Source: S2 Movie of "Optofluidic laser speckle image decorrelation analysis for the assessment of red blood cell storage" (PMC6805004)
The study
The authors draw blood from Sprague Dawley rats, keep the red blood cells (RBCs) refrigerated with CPDA-1 for up to 42 days, and use laser speckle imaging in a transparent microfluidic channel to look for storage-related changes. RBCs are washed and resuspended in platelet-free plasma at about 45% hematocrit.

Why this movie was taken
It illustrates the RBC flow measurement. Two labelled panels are stacked: fresh RBCs (top) and RBCs stored for 35 days (bottom). Suction draws each sample through a channel 1 mm wide and 45 µm high; the region imaged is near the outlet. There is no fluorescent marker: grey level is transmitted 532 nm laser light, and the grainy pattern is speckle. The caption calls it a real-time display; no frame interval is given for the movie, though the speckle camera ran at 1,250 frames per second. The small vertical line in each panel is not explained. Scale bar 100 µm.

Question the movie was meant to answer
How do fresh and 35-day-stored RBC samples move through the imaged region, and do they differ?

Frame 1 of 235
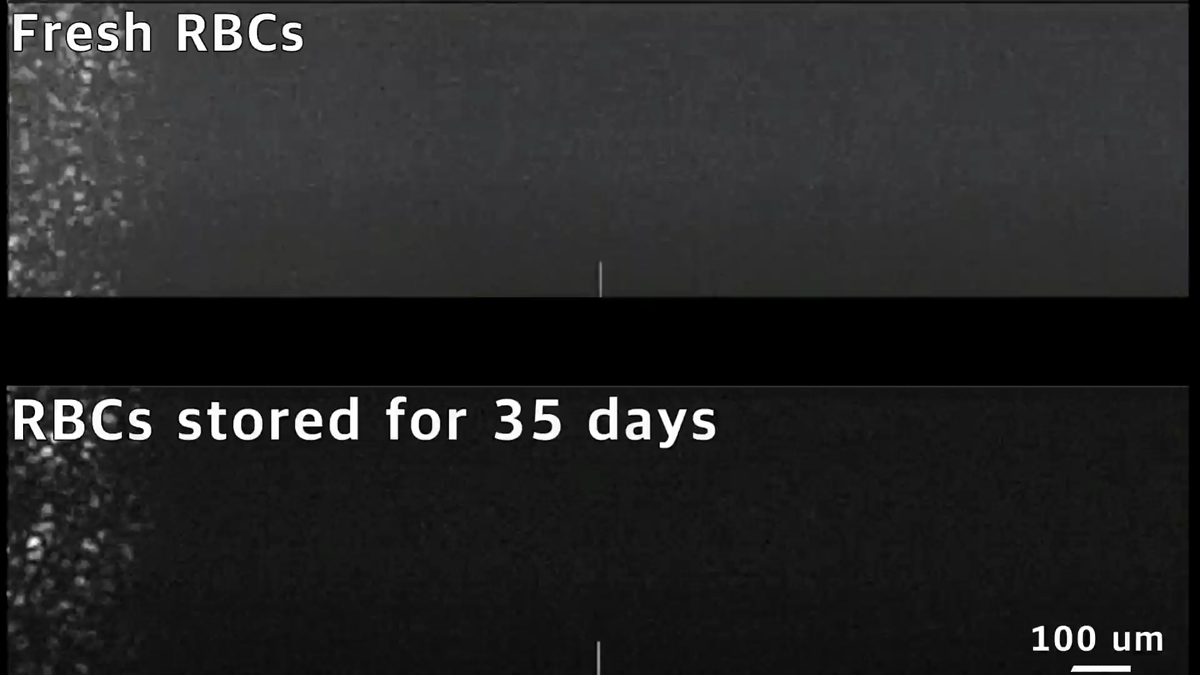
Rat red cells at about 45% hematocrit, resuspended in their plasma, are being drawn by suction through a channel only 45 µm high, a few cell diameters deep. A healthy RBC is a biconcave disc with excess membrane over a flexible spectrin skeleton, so it can bend and tank-tread under shear, and plasma proteins such as fibrinogen let cells stack reversibly at low shear. In other storage studies, cold-stored cells lose ATP, suffer oxidative damage, shed vesicles and become spiky or spherical and stiffer. The comparison asks whether 35 days of this changes how the population moves.

At the start, both samples seem to be just entering: a grainy band about 200 µm deep occupies one end of each field, while the rest is nearly smooth. RBCs scatter and absorb 532 nm light, so the band is probably the leading edge of the cell suspension and the smooth stretch is channel without cells, though one frame cannot prove it is advancing. The grains are interference from many cells, not individual RBCs. Both fronts sit at nearly the same place, so no difference in movement is visible yet. The darker stored panel may reflect illumination, since it is darker even where cells seem absent.

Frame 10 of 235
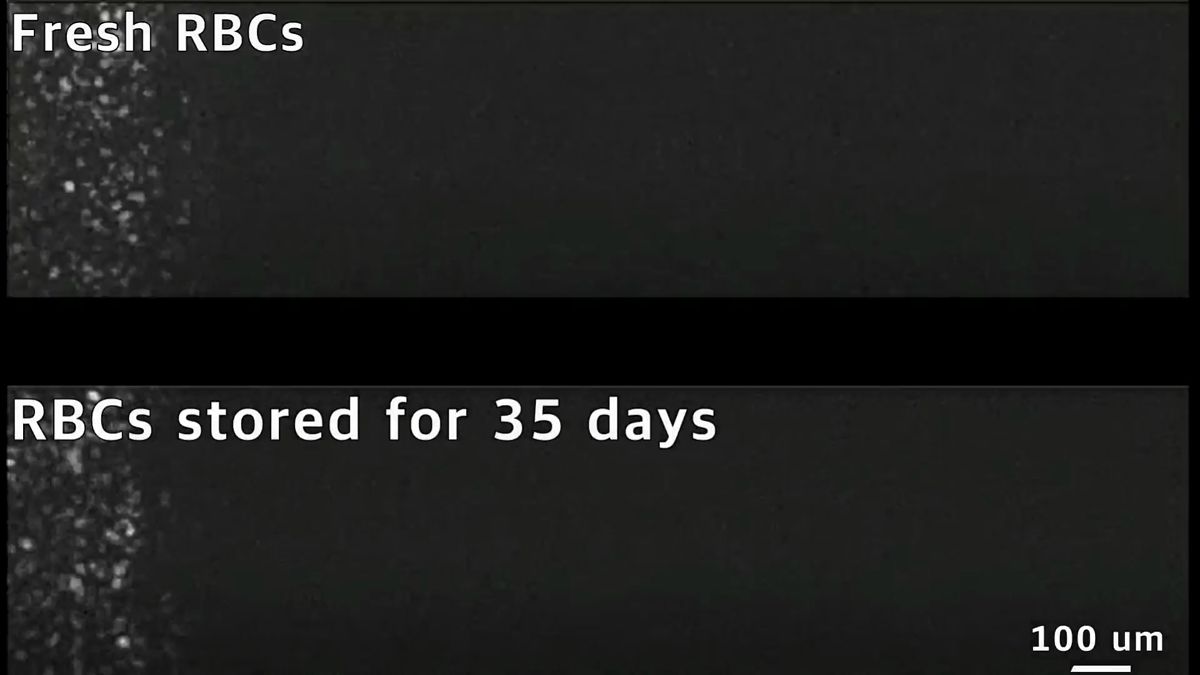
Both red cell populations are being drawn slowly forward as packed suspensions, which supports the earlier guess that the grainy band is an advancing front. The fresh cells' ragged edge has moved on by roughly 80 µm, in small steps. The stored cells have advanced by only about 30 to 50 µm. This hints that they lag, but the gap is still within the uncertainty of a ragged edge, so no storage effect can be claimed yet.

Each front stays roughly straight across the imaged width. This fits a channel much wider than it is high, where drag comes mainly from the floor and ceiling and speed varies little from side to side away from the walls. The grain pattern also rearranges behind each edge, as expected when cells shift and tumble, though brightness flicker and compression contribute.

The two cell-free regions are now similarly dark, so the earlier brightness difference was probably illumination, not cell damage.

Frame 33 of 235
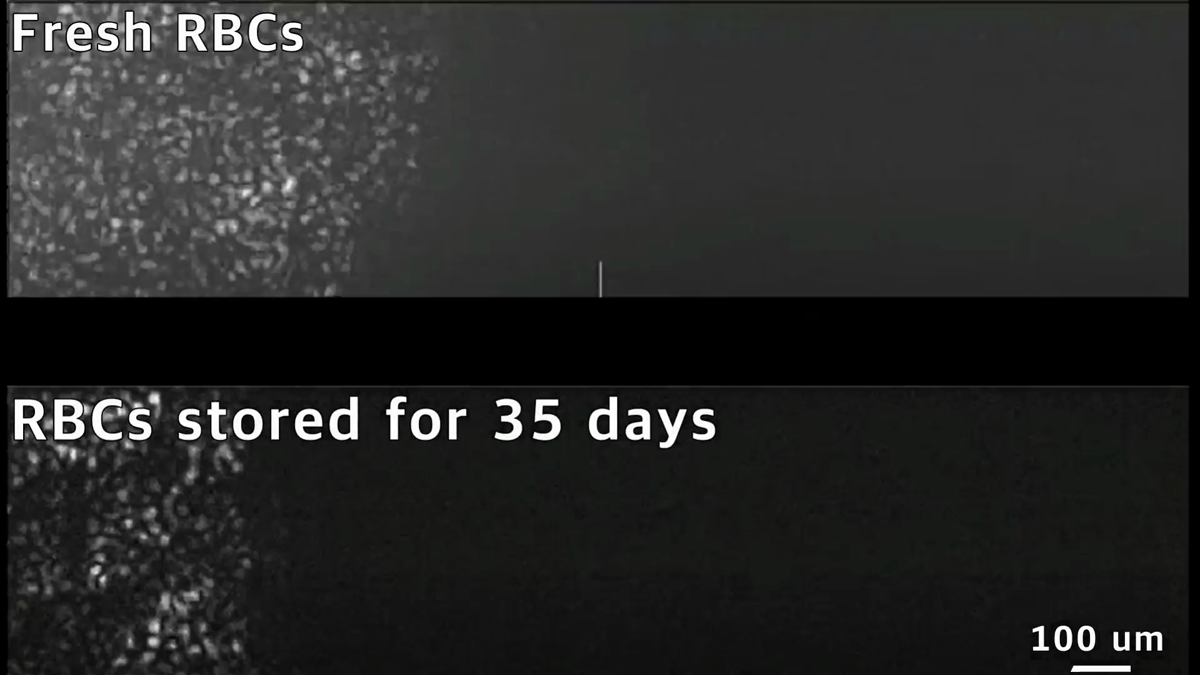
The two red cell populations now move at clearly different speeds: the fresh cells have pushed forward by roughly 300 to 400 µm since the last note, the stored cells by only about 150 µm. Both advance without stopping, and the gap widens gradually, so it now exceeds the uncertainty of the ragged edges.

Slower stored cells fit a stiffer population. At 45% hematocrit cells constantly squeeze past one another, and cells that cannot bend or tank-tread probably raise the suspension's viscosity, so the same suction would move it less. Deformability is not measured here, and unequal suction, hematocrit or channel resistance could give the same gap.

The fresh front now slants, one side leading by about 100 µm, so the earlier straight-front description holds only loosely; uneven resistance across the channel is a possible cause. The fresh panel's brightening extends into its cell-free stretch, so it reports light or exposure, not the cells.

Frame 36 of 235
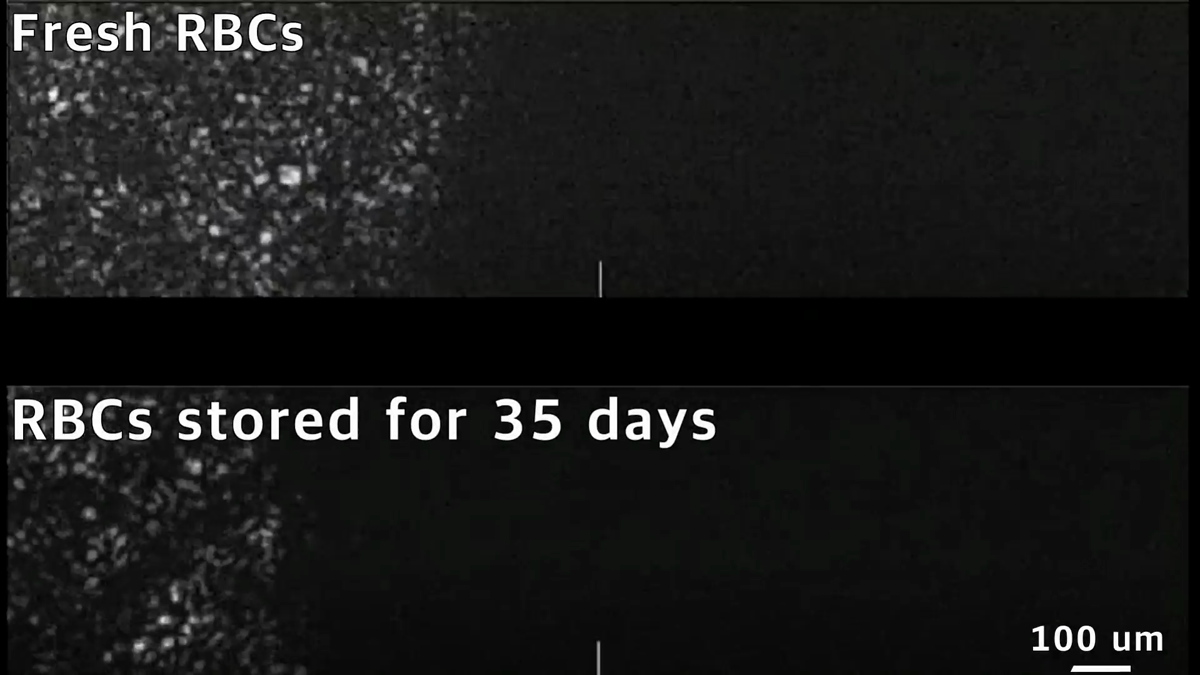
Both red cell populations keep advancing under suction, and the fresh cells stay ahead. Over these three frames the fresh front gains about 70 µm on its leading side and about 150 µm on its lagging side, while the stored front gains roughly 50 to 60 µm. The fresh lead is now close to 300 µm. The stored cells are therefore slowed but not stuck, as expected if cells that deform poorly raise the suspension's resistance without jamming the channel. That link remains a guess.

The fresh cells' slant has about halved, so the uneven resistance I suggested was probably local or temporary, unless video compression delayed updates along the edge. Both fronts move in uneven steps, so three frames are too few to claim a change in speed.

The grains behind the fresh edge rearrange completely, consistent with moving scatterers, but their changing density and contrast mostly follow flicker and compression and do not measure cell number.

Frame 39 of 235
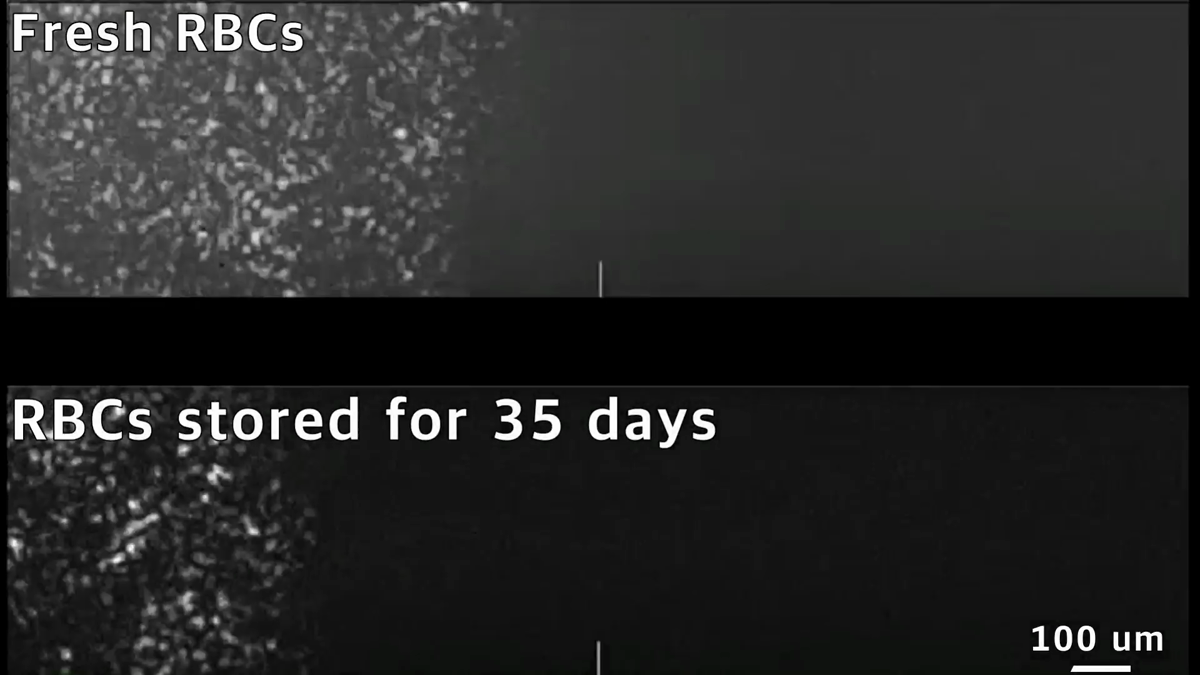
Both red cell populations are still drawn forward, but over these three frames they cover similar distances: roughly 30 to 50 µm for the fresh front and 40 to 50 µm for the stored one. The fresh lead therefore stays near 250 to 300 µm. If stiffer stored cells raise the suspension's resistance, the lead should keep widening over longer stretches. This interval neither supports nor weakens that guess, because the ragged edges blur differences this small.

Each front moves in jumps, and between jumps the grain pattern holds still too. These are probably repeated video images, so the uneven steps noted earlier should not be read as cells stopping and starting. When an image does update, the grains rearrange completely in both samples, as expected if cells shift and turn between updates. The fresh panel's brightening again spans the cell-free channel, so it does not report a change in cell packing.

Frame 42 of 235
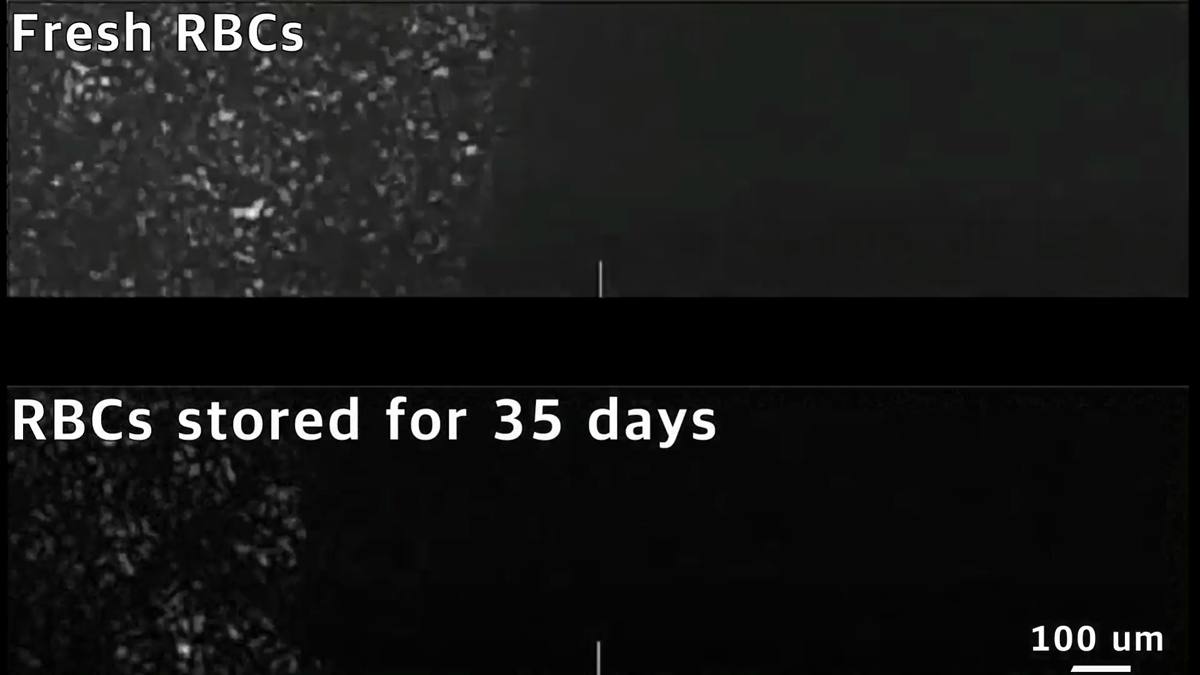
The fresh red cells are still being drawn forward, by roughly 40 to 50 µm, while the stored cells' front makes no measurable net advance. The fresh lead therefore grows slightly, to about 300 to 350 µm. This leans toward the guess that the stored suspension resists flow more, but the change is barely larger than the edges' raggedness, and dimming may hide the faintest cells at the stored front.

The stored cells have probably not jammed: their grain pattern changes almost completely near the start of the interval with little front movement, then repeats in the last image. Speckle responds to displacements much smaller than a cell, so slight sliding, turning or membrane motion could scramble it without visible progress of the front, though changing light and compression could contribute.

The fresh grains look sparser at the end, but the cell-free channel darkens too, so this does not show that cells were lost.

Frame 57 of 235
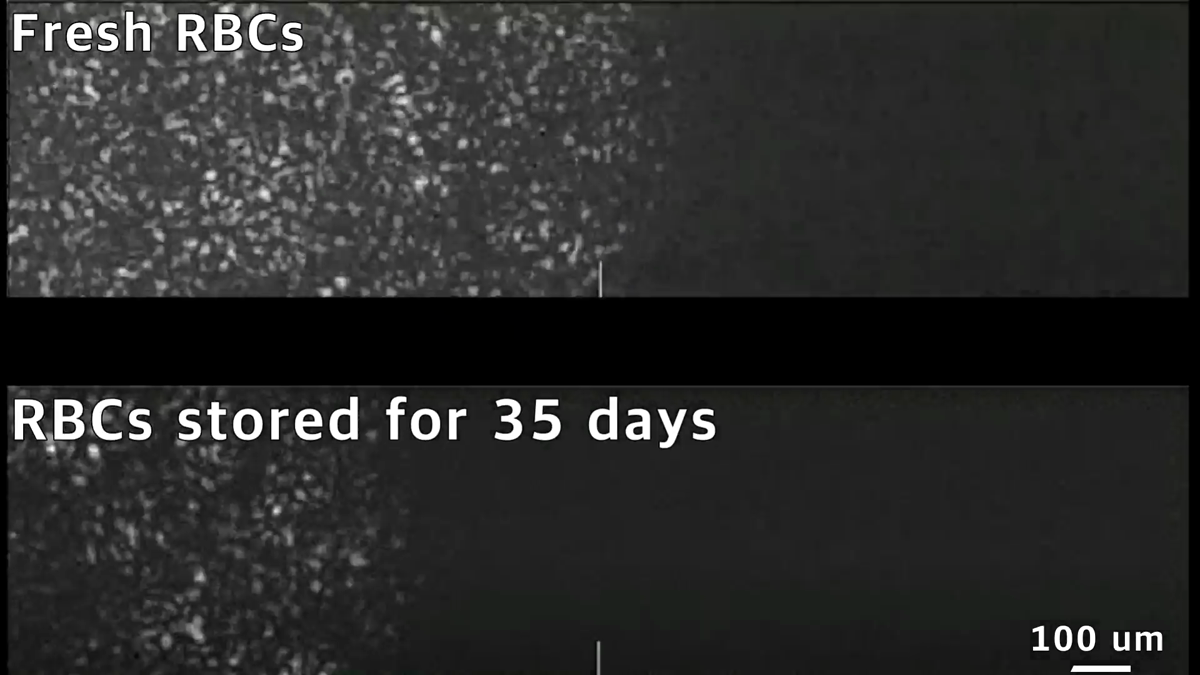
The fresh red cells again outpace the stored ones, and the stored cells are confirmed not to have jammed. Over these 15 frames the fresh front advances by roughly 250 µm and passes the marker line, crossing it near frame 53, while the stored front resumes and covers about 160 µm, leaving the fresh lead near 400 µm. The stall at the previous note was therefore brief or only apparent, from dimming or repeated images.

The fresh front's average pace is close to that of the earlier long stretch, whereas the stored front is, if anything, somewhat faster than before. The lead still widens, which fits stiffer stored cells raising the suspension's resistance, but the speed ratio is not fixed, so unequal suction or channel resistance remains possible. Neither front slows steadily as cells fill more of the view, probably because this short stretch adds little to the whole channel's resistance.

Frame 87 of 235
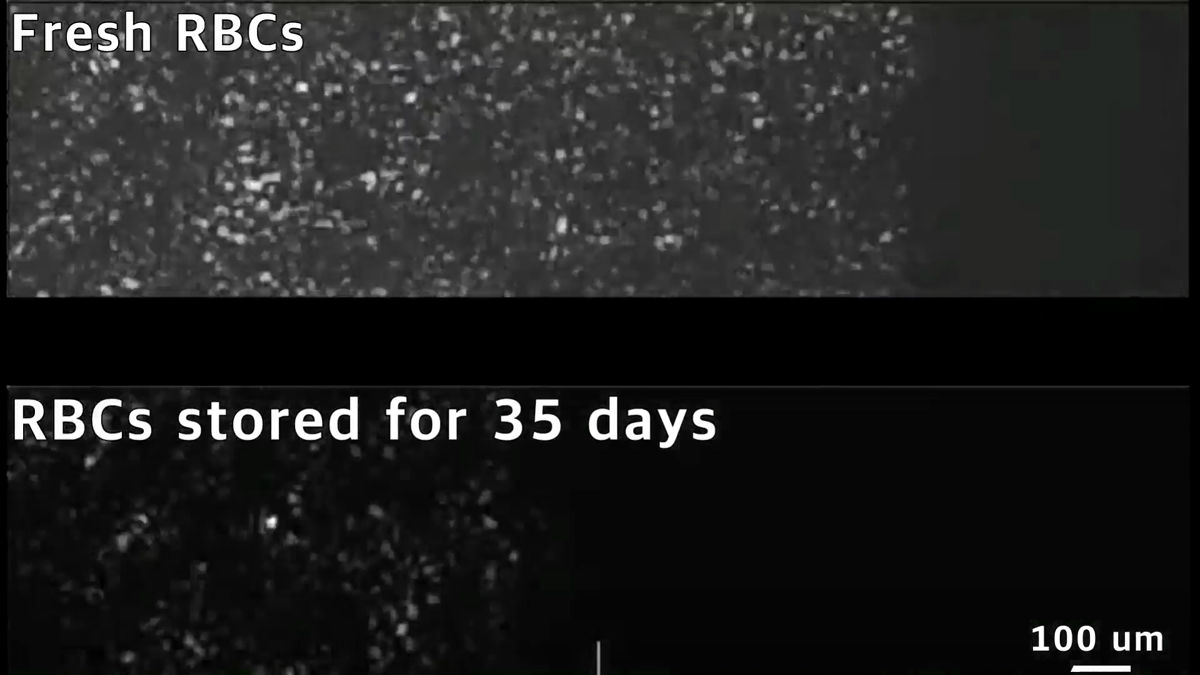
The fresh red cells keep moving at about twice the pace of the stored ones, so the difference now holds over a long, steady stretch. The fresh front advances by roughly 420 to 490 µm and lies about 540 µm past the marker line. The stored front covers about 210 to 240 µm and is still short of its line, so the fresh lead grows to about 650 µm.

The fresh pace is little changed, while the stored pace falls back to near its earliest value, so the faster stored stretch in the last note was probably temporary. A sustained gap fits stiffer or misshapen stored cells raising the suspension's viscosity, but a constant difference in suction or channel resistance would look the same.

The fresh front is now nearly straight, so its earlier slant was not a lasting flow imbalance. The stored panel's darkening includes cell-free channel, so it does not indicate cell loss, though it may hide the faintest leading cells.

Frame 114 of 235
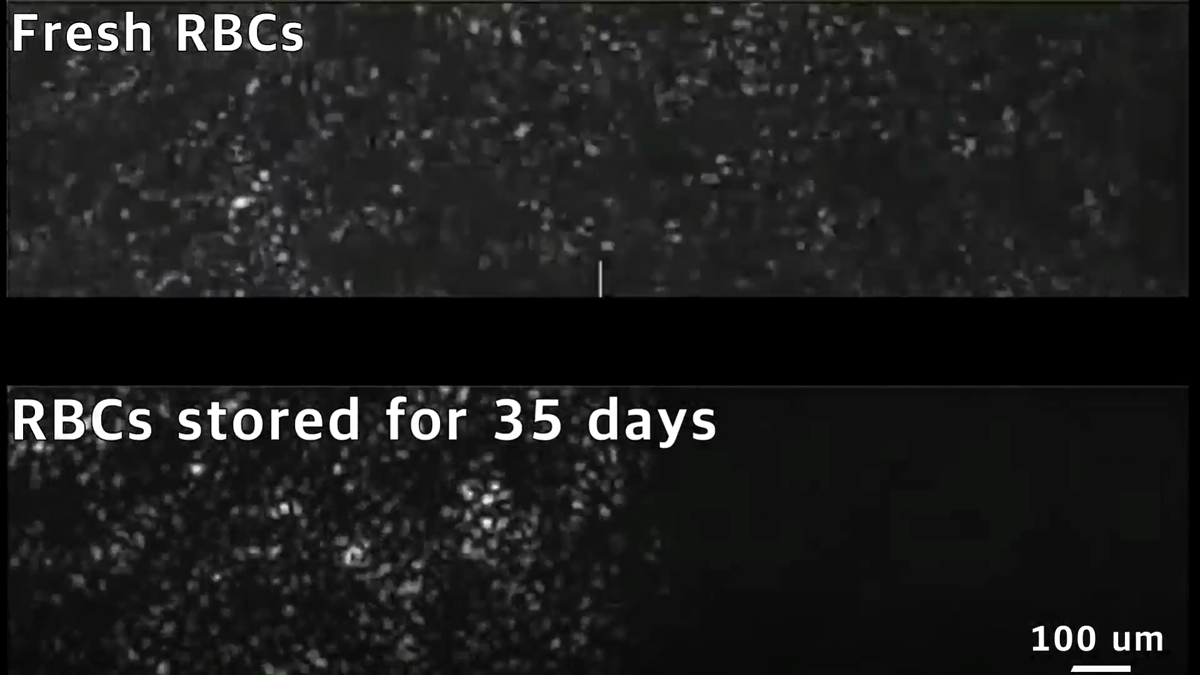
The fresh red cells have almost filled the imaged stretch, while the stored cells have only just passed its middle. The fresh front advances by roughly 320 to 380 µm and the stored front by about 200 µm, so the lead reaches about 800 µm. The stored cells came level with their marker line 100 to 105 frames into the movie, against about 53 for the fresh cells. From similar starting positions, they took about twice as long to cover the same distance.

Both paces stay close to those of the last interval, so the contrast behaves like a lasting difference in flow resistance or drive rather than intermittent plugging. Stiff, misshapen stored cells remain a plausible cause, and altered cell-to-cell adhesion could add to it. In other work, one week of CPDA-1 storage damages rat red cells about as much as four weeks damages human ones [PMC9654889], which makes marked change by day 35 plausible.

The fresh grains fade along with the background, which blurs the front but does not show cell loss.

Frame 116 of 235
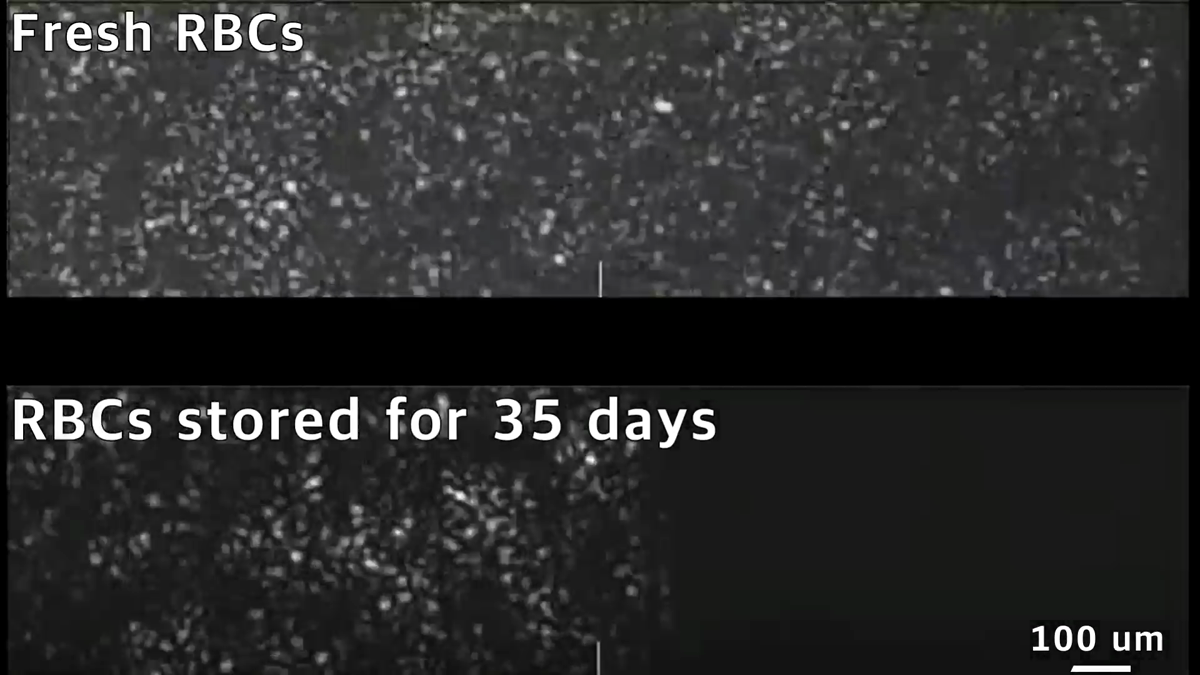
The fresh red cells are still spread along nearly the whole imaged stretch, and the stored cells remain just past its middle. Over two frames neither front moves measurably: the stored edge gains perhaps 20 µm, within its raggedness, and at the earlier paces only about 15 µm was expected for the stored cells and 30 µm for the fresh ones.

The fresh grains return in large numbers as the panel brightens, including near the far end, where they were barely visible before. This supports the earlier reading that the fading did not mean cell loss; the apparent gain at the fresh front is probably mostly cells becoming visible again.

Grains rearrange in both samples, so the stored cells are probably still shifting or turning as they creep forward. The fresh pattern first repeats, then changes all at once, so its update timing says nothing about how fast the cells move.

